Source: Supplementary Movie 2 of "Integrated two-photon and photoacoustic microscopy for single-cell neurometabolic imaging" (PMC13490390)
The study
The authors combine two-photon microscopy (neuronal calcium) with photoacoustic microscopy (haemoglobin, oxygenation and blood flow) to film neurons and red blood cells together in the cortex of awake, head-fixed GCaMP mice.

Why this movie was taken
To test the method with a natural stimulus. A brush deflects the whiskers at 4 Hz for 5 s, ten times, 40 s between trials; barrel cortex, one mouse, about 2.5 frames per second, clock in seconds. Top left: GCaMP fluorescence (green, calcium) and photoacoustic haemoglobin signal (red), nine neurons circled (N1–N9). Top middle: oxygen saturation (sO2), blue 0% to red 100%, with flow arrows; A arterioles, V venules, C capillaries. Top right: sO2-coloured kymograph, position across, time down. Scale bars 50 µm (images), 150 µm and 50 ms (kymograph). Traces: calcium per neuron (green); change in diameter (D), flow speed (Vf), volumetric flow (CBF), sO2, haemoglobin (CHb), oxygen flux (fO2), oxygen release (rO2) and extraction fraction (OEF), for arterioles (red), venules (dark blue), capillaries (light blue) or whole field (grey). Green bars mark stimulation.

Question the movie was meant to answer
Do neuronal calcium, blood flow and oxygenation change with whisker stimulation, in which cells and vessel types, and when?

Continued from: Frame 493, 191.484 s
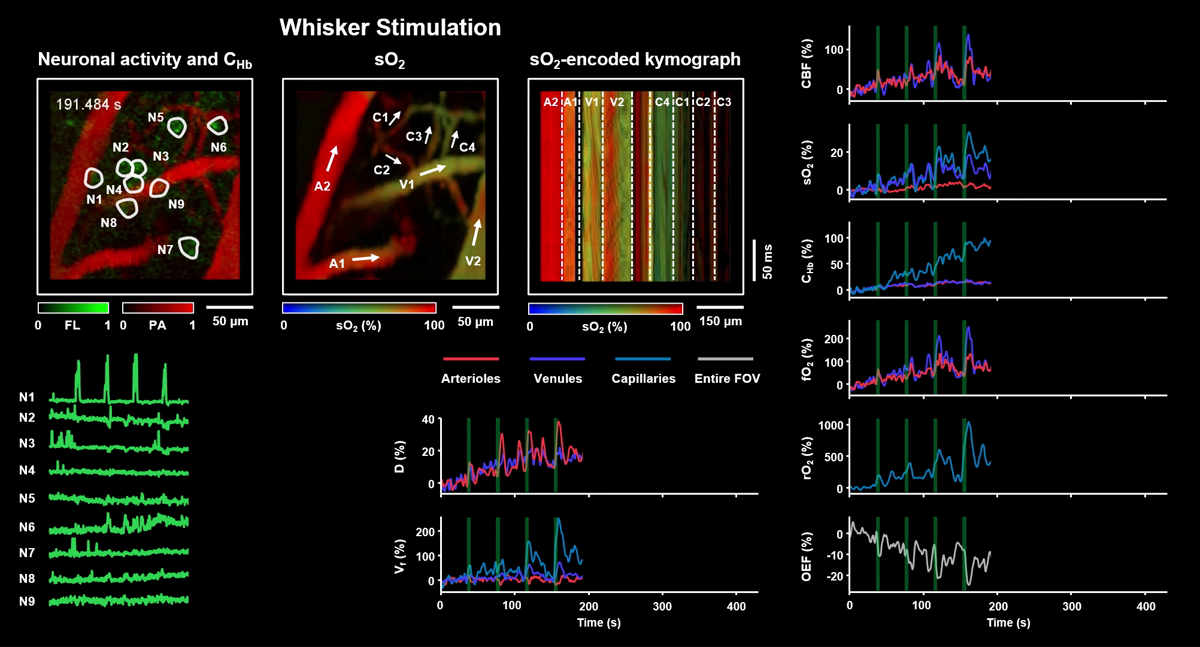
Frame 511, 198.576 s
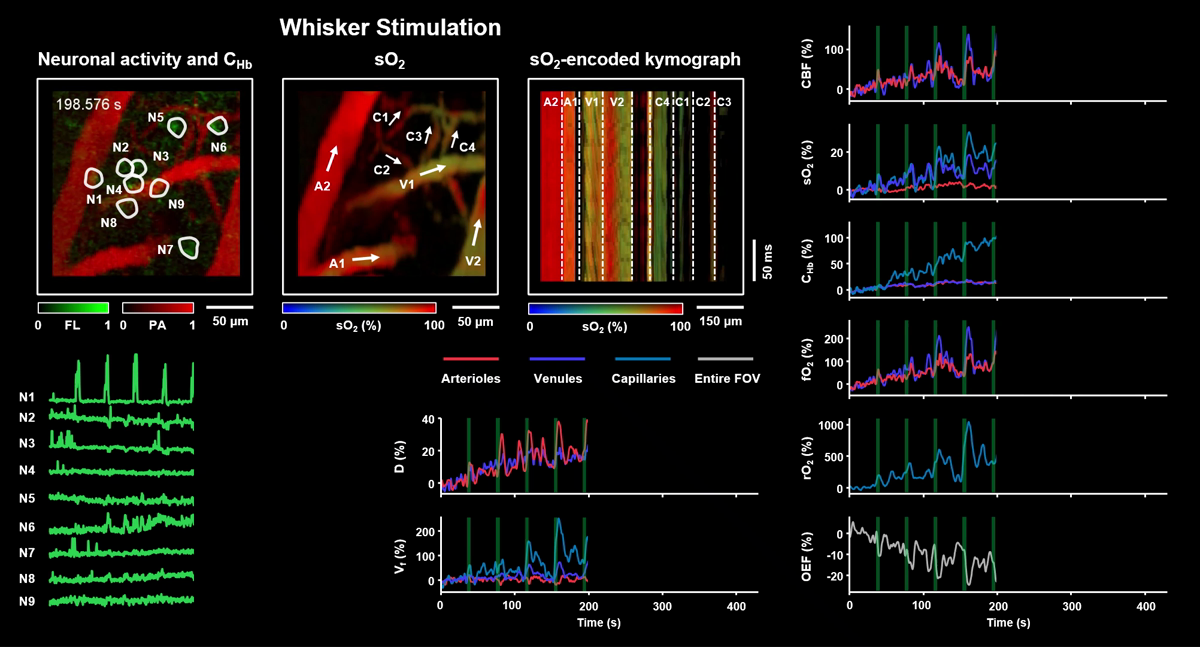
The fifth touch recruits N1 again, and the vessels add a steep supply surge to an already raised baseline. N1 is dim as the brush starts, brightest about 1 s later, dimmer but still active through the stimulus and dark again within about a second of its end. Its response now repeats in five of five trials, with no comparable response in the other circled neurons.

Supply follows late in the brush: arteriolar diameter rises from about 17% to nearly 40%, capillary speed from about 75% to 170%, and venular CBF from about 45% to 130% or more. Capillary sO2 reaches about 25% and OEF drops to about −24%, so delivery again outpaces extraction. Arteriolar speed barely changes, again pointing to relaxed smooth muscle as the main source of extra inflow.

The surge nearly matches trial four and may still be growing. The tissue shifts during and just after touch, so movement could inflate widening, and dark stretches in C2 and C3 cannot be read as stalled flow.

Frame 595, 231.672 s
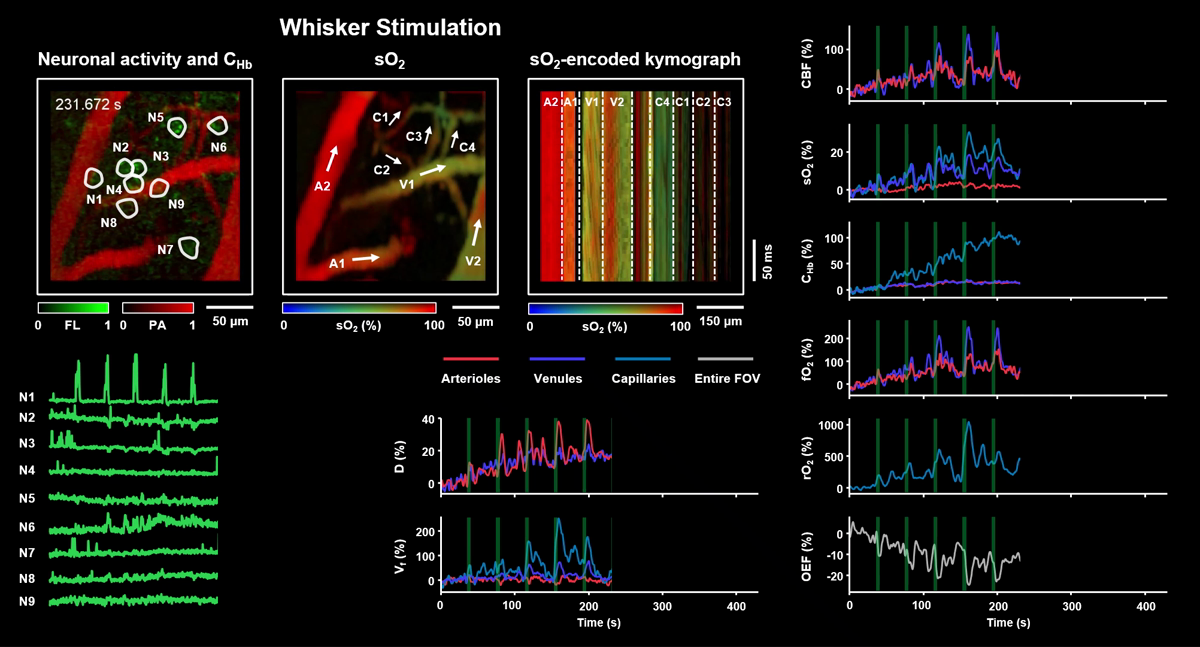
The fifth supply surge peaks just after the brush stops and then fades, but vessels and flow recover to different levels. N1 returns to baseline and stays quiet, so later vascular changes do not follow its firing. Arteriolar diameter peaks near 40%, drops below 20% within about 10 s and then holds around 15–19%, probably as smooth muscle regains tone. Venular CBF falls from about 140%, capillary speed subsides steeply, and by about 227 s CBF is back near its starting value even though the arterioles remain wider, because arteriolar speed has slipped about 15% below where it began.

As delivery slows, red cells again give up a larger fraction of their oxygen: C4 becomes less oxygenated, capillary sO2 falls unevenly and OEF recovers from about −23% to near −10%. No arteriolar wave rivalling the touch response appears this time, so unstimulated surges are not an obligatory echo of touch. Capillary CHb levels off near 100%, suggesting that the slow gain in capillary red-cell content is reaching a limit.

N4 fires one brief transient at about 228.5 s and N7 another about 2 s later. Both precede the sixth brush, so this is spontaneous firing.

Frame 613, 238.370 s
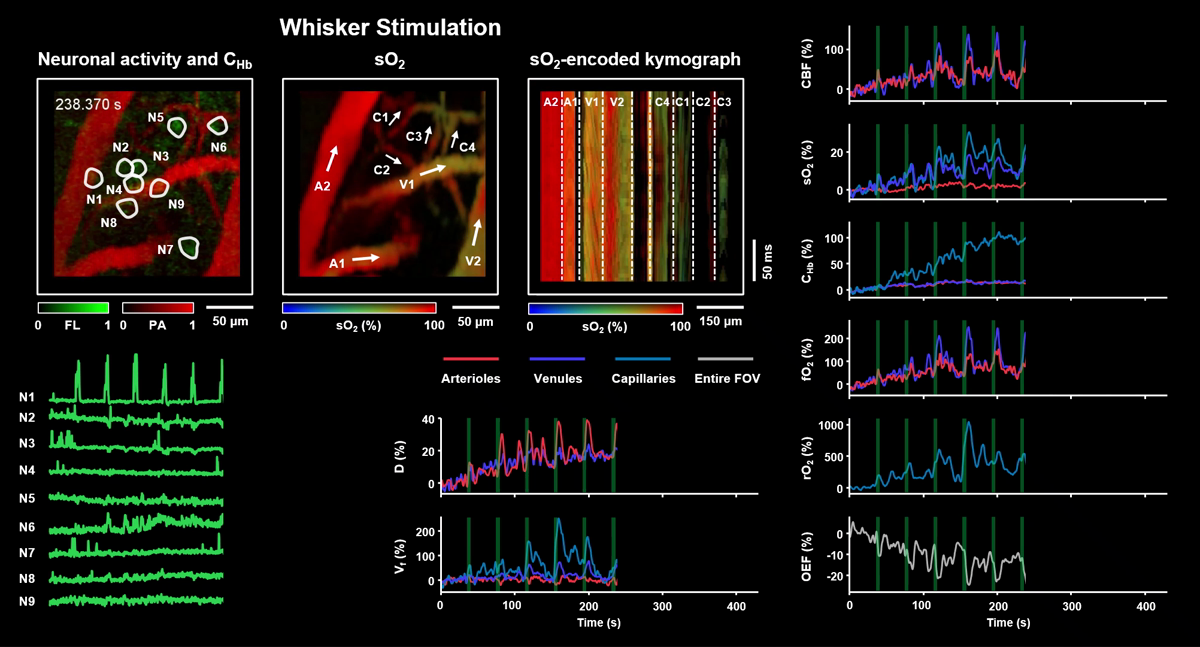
The sixth touch recruits N1 again, and the supply surge follows with its larger-vessel component largely intact. N1 is dim as the brush starts, bright within about a second, active through much of the stimulus and dark again shortly after it ends, making six responses in six trials; its peak nearly matches the early trials. The uncircled patch near A1 also brightens in the first 2 s. N4 and N7 stay quiet during touch, having fired only before it.

A2 widens from between 2 and 3 s into the brush, and V1 becomes clearly better oxygenated late in the stimulus and gains more afterwards, lagging N1. Arteriolar diameter climbs from about 17% to 35% or more and venular CBF to about 120%, while OEF drops back towards −22%, so delivery again outruns extraction. Capillary speed reaches only about 60–80%, well below trial five at this stage. Arteriolar relaxation is thus more reproducible than flow in these few capillaries, where red-cell routing probably varies; tissue shift also makes C2 and C3 unreliable here.

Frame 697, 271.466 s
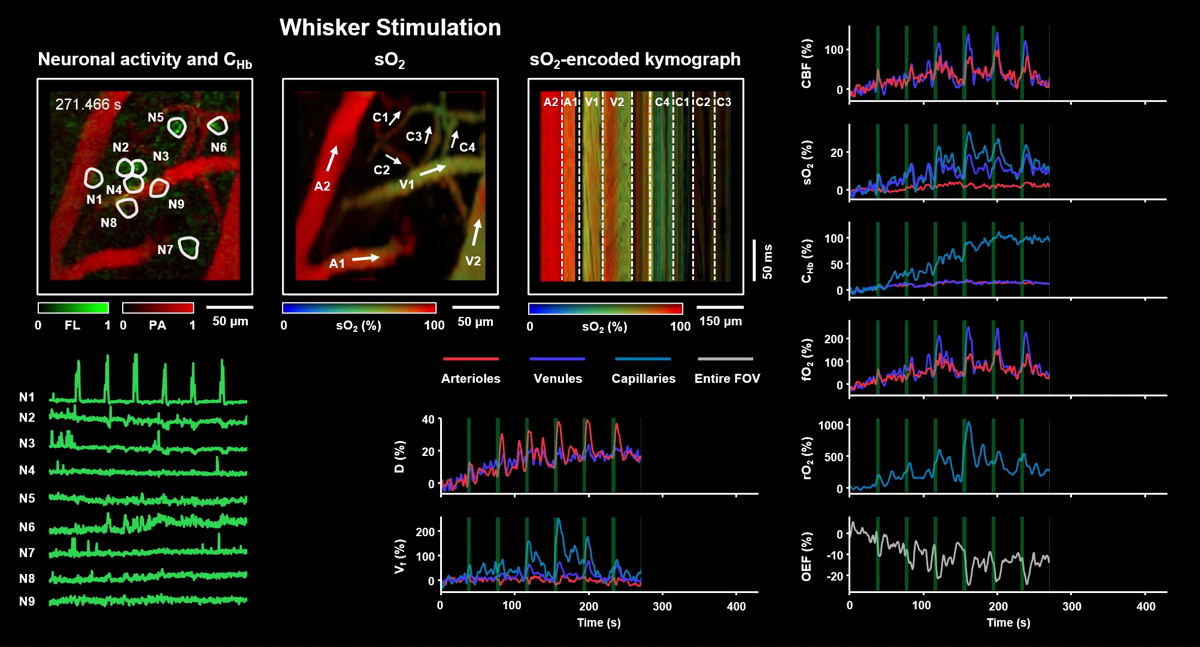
The sixth supply surge peaks around the end of the brush and fades, leaving arterioles and capillaries altered while bulk flow returns almost to where it started. N1 falls silent as its calcium clears, and no other circled neuron sustains activity. Arteriolar diameter drops from about 37% to the mid-teens, mostly within 10 s, probably as smooth muscle regains tone. Venular CBF falls from about 120% and, after a small rebound, CBF reaches roughly +5–10% just before the next touch, because wider arterioles now carry blood 15–20% slower than at the start.

Capillary speed never approaches its trial-four peak, and oxygen release tops out near 550% before drifting towards 200–300%. This supports the view that capillary flow varies more between trials than arteriolar dilation. As delivery slows, V1 and especially C4 lose oxygen, and OEF recovers from about −23% to between −10% and −15%.

Venular diameter mostly stays in the mid to upper teens and capillary CHb near 100%, so the slow change in the vessels has largely plateaued, perhaps because arousal has stabilised. Only small fluctuations follow, without another large unstimulated dilation. The seventh brush is about to begin.

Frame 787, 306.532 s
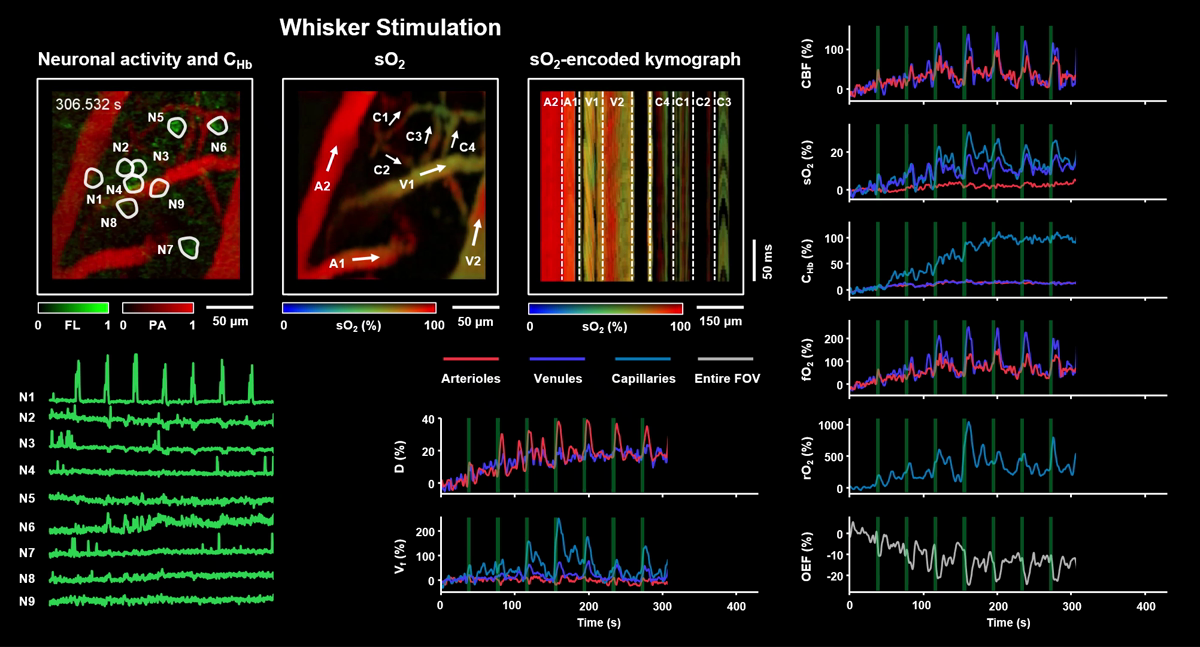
The seventh touch drives the same sequence again: N1 fires, oxygen supply overshoots demand, and both subside. N1 produces one transient, making seven in seven trials, and then stays quiet. Arterioles dilate from roughly 15% to 35%, peaking a few seconds after the brush, and venular CBF exceeds 110%. Capillaries take part more strongly than in trial six: their speed reaches about 130% and oxygen release about 750–800%, while OEF falls to about −23%. N1 and arterioles thus repeat reliably, while capillary delivery varies.

About 12 s after the brush, V1 and C4 have lost oxygen and OEF has partly recovered, as slower blood gives up a larger fraction. Without touch, V1 then regains a little oxygen, OEF dips to roughly −16% and arterioles widen slightly. N4 fires two brief transients, at about 294 and 305 s, supporting the view that its earlier one was spontaneous, and N7 joins the second at about 304 s. The tissue shifts right after this paired firing and the arterioles begin to widen again as the interval closes, so a movement or arousal episode may be starting. Capillary CHb remains near 100%.

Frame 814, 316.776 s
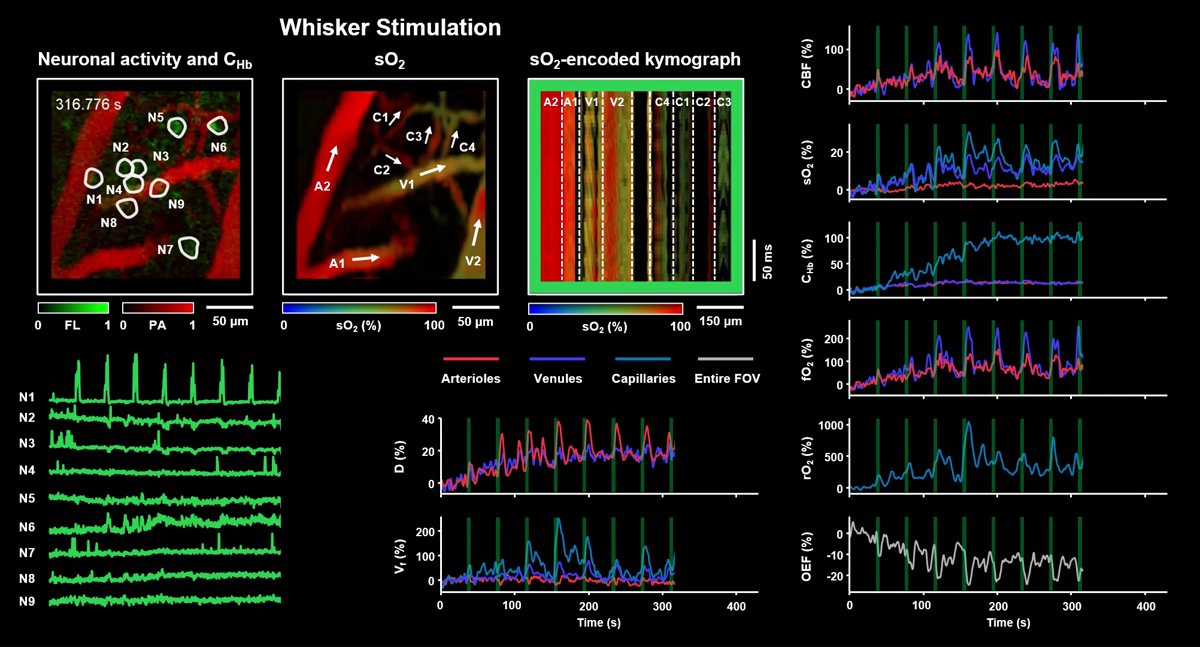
The eighth touch recruits N1 again, but a full vascular surge came first, without touch. Between about 306 and 309 s, ending 2 s before the brush, the arterioles widen from the mid-teens to about 31%, V1 visibly gains oxygen, venular CBF and oxygen flux spike to about 140% and 250%, and OEF falls to about −22%. N4 and N7 had fired at 304–305 s and the tissue then shifted, so a brief movement or arousal episode probably drove this surge; in awake mice such fidgets are a main source of spontaneous blood-flow changes [PMC8802326]. A2 itself broadens, so displacement alone cannot explain it.

N1 brightens within about a second of brush onset and stays active through much of the stimulus, making eight in eight, though this is one of its weaker responses. The uncircled patch near A1 responds as well. The vessels meanwhile move the other way: A2 narrows and V1 loses oxygen through the first half of the brush as the earlier surge drains away. New widening is only beginning as the brush ends, so touch-evoked dilation is delayed or masked here. The tissue shifts again at that point, leaving capillary streaks unreliable.

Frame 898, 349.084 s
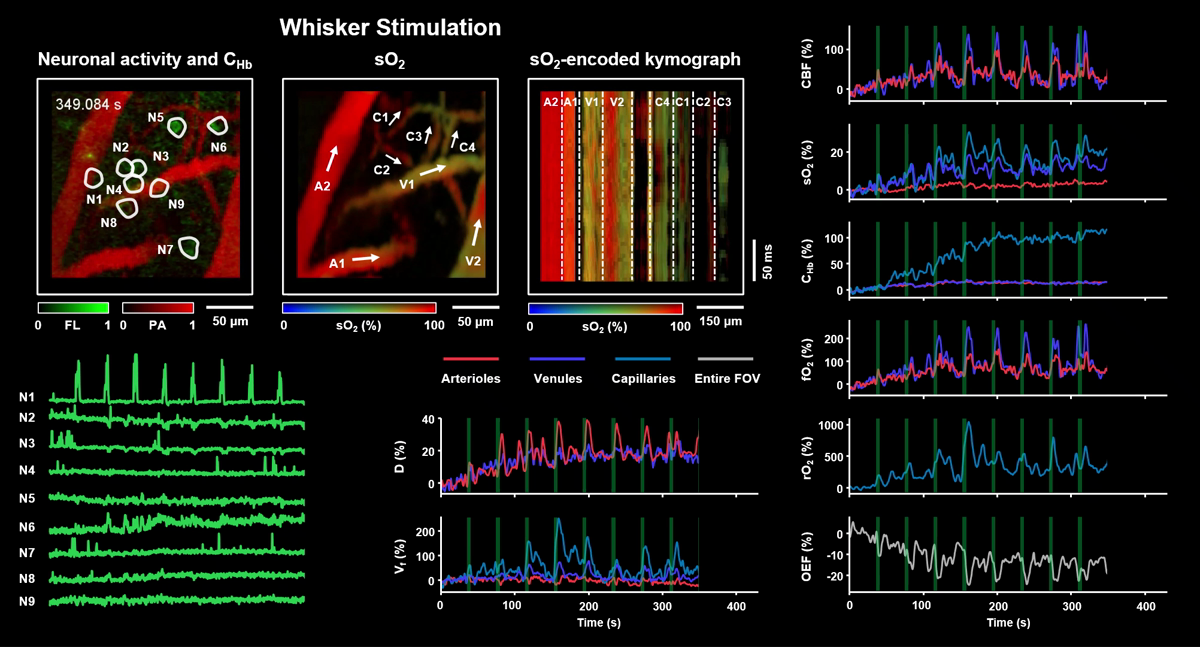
The eighth touch's own supply surge proves delayed rather than absent: arterioles dilate to about 32% some 2 s after the brush ends, then narrow to below 20%. Venular CBF peaks again near 140%, capillary speed reaches roughly 150%, and OEF drops to about −22%, so delivery again exceeds extraction. The pre-touch surge therefore did not prevent a touch response, although it probably postponed or overlapped it. N1 switches off around brush offset and stays quiet, while N4 fires small transients near 320 and 333 s, unrelated to touch.

As smooth muscle probably regains tone, flow subsides over the following 10–15 s, capillary sO2 eases from about 27% to 20% and OEF recovers to about −12%. Then, without touch, the arterioles start widening again: from about 345 s they climb from roughly 17% to nearly 30%, V1 regains oxygen and OEF falls to about −18%, all before the ninth brush. Tissue displacement disrupts the capillary streaks at the same time, so movement or arousal is again the likeliest cause. Capillary CHb creeps to about 115%, so its plateau was not final; more red cells are probably occupying these capillaries.

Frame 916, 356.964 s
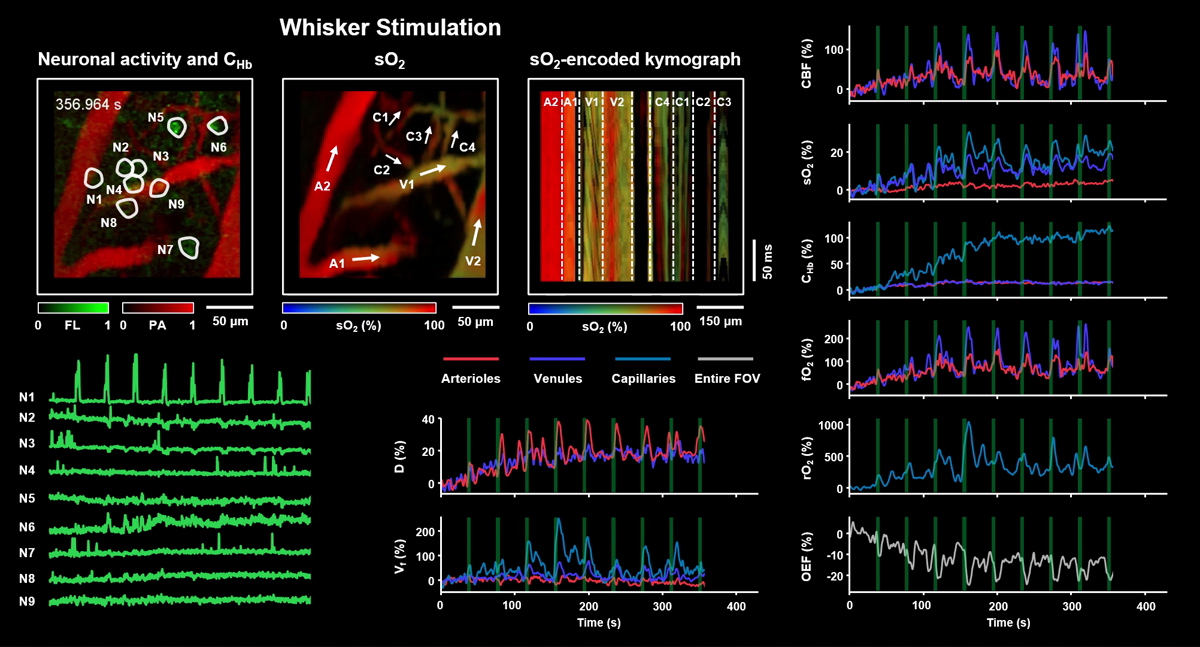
The ninth touch recruits N1 again, but it arrives when the arterioles are already dilating, so the vascular surge was not started by touch. A2 is at its widest as the brush begins and narrows through the stimulus, from about 36% to 23% above its starting width. Flow and oxygenation still rise in the first seconds: CBF climbs to about 70%, V1 gains further oxygen and OEF reaches about −22%, so touch may add delivery to a surge already under way. V1 then loses some of that oxygen before the brush ends. Capillary speed rises only modestly, to about 70%.

N1 is dim at brush onset, brightens over the next second or two, is brightest about midway and is dark again as the brush ends, making nine responses in nine. The uncircled patch near A1 brightens with it, while the other circled neurons add no clear response. Touch thus still reaches this patch of cortex in the usual way while the vessels follow a different clock, probably set by movement or arousal. The tissue shifts around brush offset, making capillary streaks, especially C3, unreliable.

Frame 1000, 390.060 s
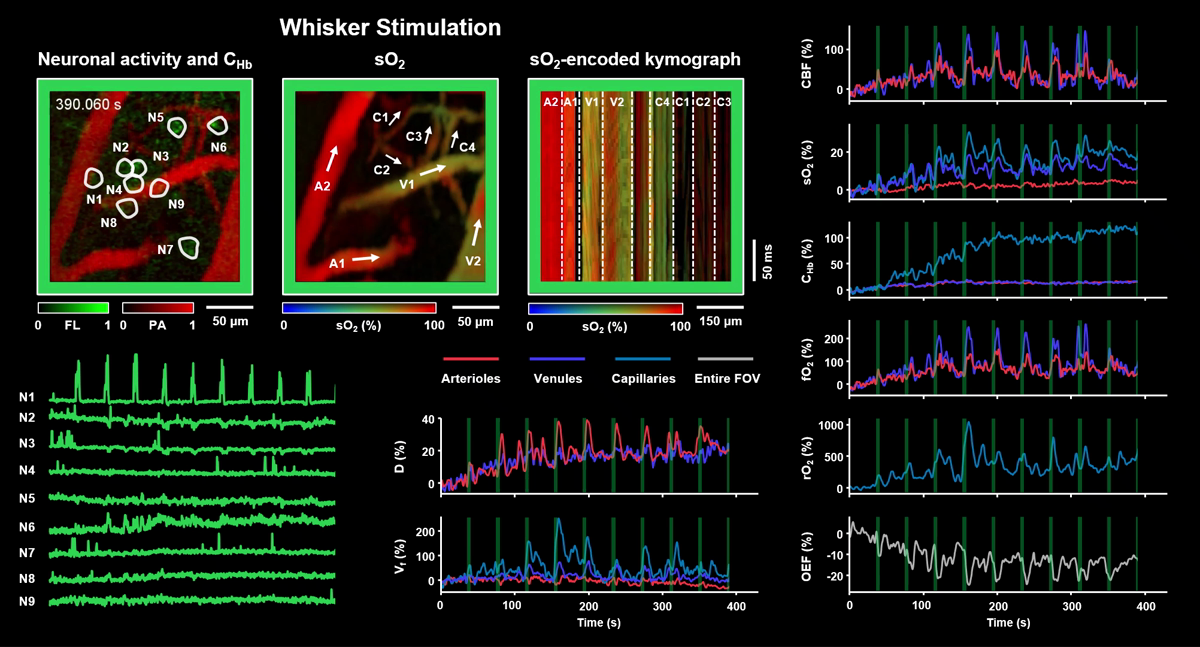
The ninth supply surge fades slowly, and by the time the tenth and last brush begins, flow is close to its starting value although the vessels are not. N1 stays quiet after its calcium clears; its last three peaks are lower than those of its first trials. Arteriolar diameter falls from about 35% to roughly 20% over some 25–30 s, probably as smooth muscle regains tone. Near 367 s capillary speed and oxygen release rise once more, to about 70% and 550%, without touch or arteriolar widening, and then subside. V1 becomes less oxygenated and OEF recovers to about −12%, as slower blood again gives up a larger fraction.

Arteriolar speed has sunk to about 30% below its starting value, so the widened arterioles carry only about 5–10% more blood than at the beginning: diameter and speed nearly cancel. Capillary CHb stays near 110–120%. C2 and C3 streaks look steadier once the tissue settles, so their earlier gaps were probably motion, not stalled flow. N9 fires one brief transient about 4–6 s before the brush, so it is spontaneous.

